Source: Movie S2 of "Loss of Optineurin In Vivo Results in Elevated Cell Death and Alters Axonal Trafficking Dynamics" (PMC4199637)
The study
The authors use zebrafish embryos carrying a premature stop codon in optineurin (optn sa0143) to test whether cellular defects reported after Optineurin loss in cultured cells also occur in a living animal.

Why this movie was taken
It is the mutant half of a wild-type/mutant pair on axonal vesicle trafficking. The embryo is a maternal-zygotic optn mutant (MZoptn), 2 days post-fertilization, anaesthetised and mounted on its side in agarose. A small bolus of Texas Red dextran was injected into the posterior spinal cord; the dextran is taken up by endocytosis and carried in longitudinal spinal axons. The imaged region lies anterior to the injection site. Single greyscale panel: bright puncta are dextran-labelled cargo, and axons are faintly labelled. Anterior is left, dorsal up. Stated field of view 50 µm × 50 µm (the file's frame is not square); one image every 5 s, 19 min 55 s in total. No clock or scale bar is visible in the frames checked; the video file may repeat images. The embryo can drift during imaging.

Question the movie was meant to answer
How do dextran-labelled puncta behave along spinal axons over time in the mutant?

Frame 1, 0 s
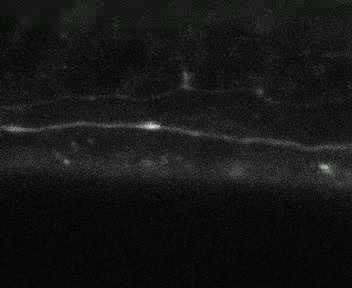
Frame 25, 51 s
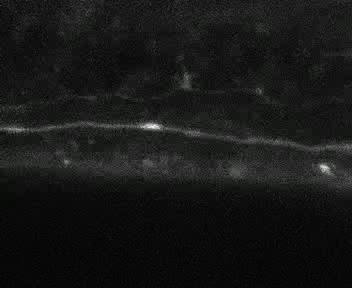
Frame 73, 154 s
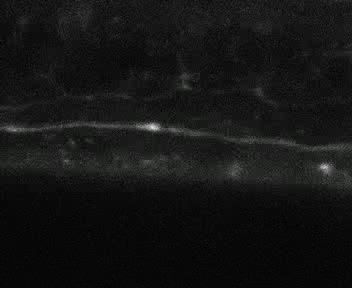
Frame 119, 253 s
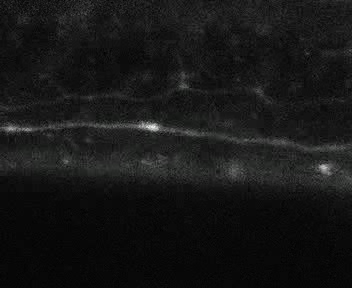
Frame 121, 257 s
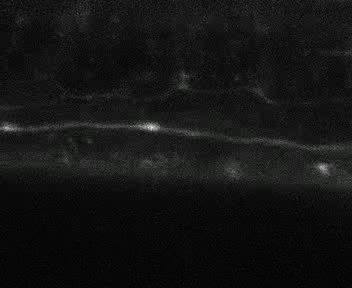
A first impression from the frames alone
One dextran cargo crosses the field almost uniformly and passes a parked accumulation without resolvable slowing. Seen: a spot lies about 23, 18, 12, 9 and 3 µm posterior to the large accumulation in successive pictures, then about 2, 6-7, 12-13 and 17-18 µm anterior to it. The steps just before and after the accumulation (about 6 and 5 µm) match the rest, so the site does not visibly delay it. Known: parked organelles and varicosities can slow moving cargo, and Optineurin binds myosin VI, Rab8 and huntingtin in cultured cells. Inference: track and motor are intact past the parked site, and normal Optineurin is not required for such a run. According to the earlier notes, the wild-type companion shows slower, more interrupted cargo, so a loss of pausing or tethering is a possible reading. It rests on one run, and the absolute speed depends on whether pictures are 21 s or 5 s apart.

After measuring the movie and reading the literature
Moving particle passes one parked clump without delay
In a zebrafish lacking Optineurin, one dye-filled particle ran headward along a nerve fibre at about 1 µm per second and passed a bright stationary clump without measurable delay, but seems to have lingered briefly at a second, weaker clump; the original paper already plots this same run.

What cannot be tested comes first. There is one mutant run, and no wild-type cargo here meets a comparable clump, so nothing in these movies tells us whether Optineurin holds cargo at parked sites.

The run itself is real. A bright spot enters the posterior edge of the mutant axon in the third picture and moves only anteriorly, reaching the left edge ten pictures later. Its mean step is 5.06 µm, varying by 18%. It crosses the large clump in a 5.4 µm step, with a fitted delay of -0.5 s (95% range -2.3 to 1.2 s). Shuffled or unrelated tracks score half as well at most.

Two measurements go against a smooth reading. One step, ending 9 µm posterior to the clump, is only 3.1 µm; the spot is smeared there, but the paper's panel agrees on its place. And at the weaker anterior clump the last step shortens to 3.2 µm and the extra light stays for two pictures, at 6.6 and 6.3 SD above baseline. At full speed the spot should have left. Being at the field edge, this could be slowing, a short stop or partial loss of cargo. So the spot is undelayed at 1 of 2 clumps, not at parked sites in general.

The file's clock misleads: its 56 pictures are 5 s apart by Figure 8's time codes, giving 1 µm/s, ordinary for fast transport.

In the wild-type movie two cargoes move more slowly and pause in 8 of 27 and 1 of 9 steps. Eight of those nine pauses lie away from static bright spots; one coincides with a weak one. The contrast between movies is not a fair sample: the authors call this mutant punctum faster than average and the wild-type one a little slower.

The source paper already shows the finding. Figure 8M-P is this punctum and Figure 8L its speed, which my values of 0.95, 1.06 and 0.94 µm/s reproduce. Its analysis of 26 wild-type and 22 mutant puncta reports less paused time in mutants at equal overall speed. Only the crossing of the clump, visible between panels N and O, goes undiscussed in the passages read. Motors are known to bypass obstacles, and stationary cargo is known to obstruct, so a single free passage is unsurprising.

That this mutant axon supports a long, fast run is seen. That intact Optineurin is dispensable for it follows for this one run, with the paper's caveat of a possible truncated fragment. Motor, track and tethering explanations remain inference.

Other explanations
1. Loss of Optineurin removes pausing or tethering at parked sites. Needed test: matched wild-type and mutant encounters with clumps; cannot be run here. For: the paper's population data (26 WT, 22 MZoptn puncta; paused time about 20% vs 7%, p=0.03; pause length p=0.02) concern pausing in general, not at clumps. In WT, 1 of 9 steps of the second track pauses at x=268, on a weak static bright peak at 268. Against: 8 of 9 WT pauses lie at x=103-132, away from the static peaks (57, 151, 206, 268, 337); the first WT cargo crosses the strong peak at 151 without a pause, though with slow steps of 0.73 and 1.2 µm just before it; and the mutant spot itself appears to linger at its anterior clump. About 10%. 2. Several spots mistaken for one: no second spot on the line in any picture; under 3%. 3. Cargo exchange at the large clump: brightness rises from 24.5 to 28.8, but as a ramp begun before arrival (step 2.1 ± 1.3, not significant), and the spot does not dim (amplitude 16-31 before, 35-43 after); under 5%. Exchange at the anterior clump is not excluded. 4. Compression or drift artefact: affects spot shape, but the paper's own panels show the spot at the same places; under 2%.

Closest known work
Nearest, opened: PMC4199637 (source) has the same punctum and the conclusion of steadier motion; all that is left as new is the remark that the spot crosses one clump undelayed and may linger at another. PMC6823667 (opened): review; stationary cargo can impede moving cargo, and motors can bypass obstacles; same issue, not this mutant. PMC9008462 (opened): retrograde BDNF carriers in cultured sensory axons show fast linear runs with pauses, others stationary; no Optineurin. PMC12872394 (opened): TBK1 knockdown alters direction of signalling endosomes, not paused time; different gene and effect. Abstracts only: PMC6579510 (zebrafish axonal mitochondria with moving and stationary states), PMC11544082 (axonal nodes and endosome transport in mice), PMC5469940 (myosin VI links endosomes to cortical actin in cell culture).

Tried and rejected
A first axon trace followed the wrong row and was replaced in a check. A 21 s interval was rejected: figure time codes and both speed plots fit 5 s. Deposit of dextran on the large clump was not supported. No second mutant run on the main axon scored above the shuffle range. My earlier statement that slowing at the anterior clump could not be judged was tested: excess light stays there for two pictures, so a claim covering parked sites in general was narrowed to one clump. My earlier wild-type count of 9 of 27 slow steps used a cruder whole-pixel track; with fitted positions and the paper's 0.5 µm criterion it is 8 of 27.

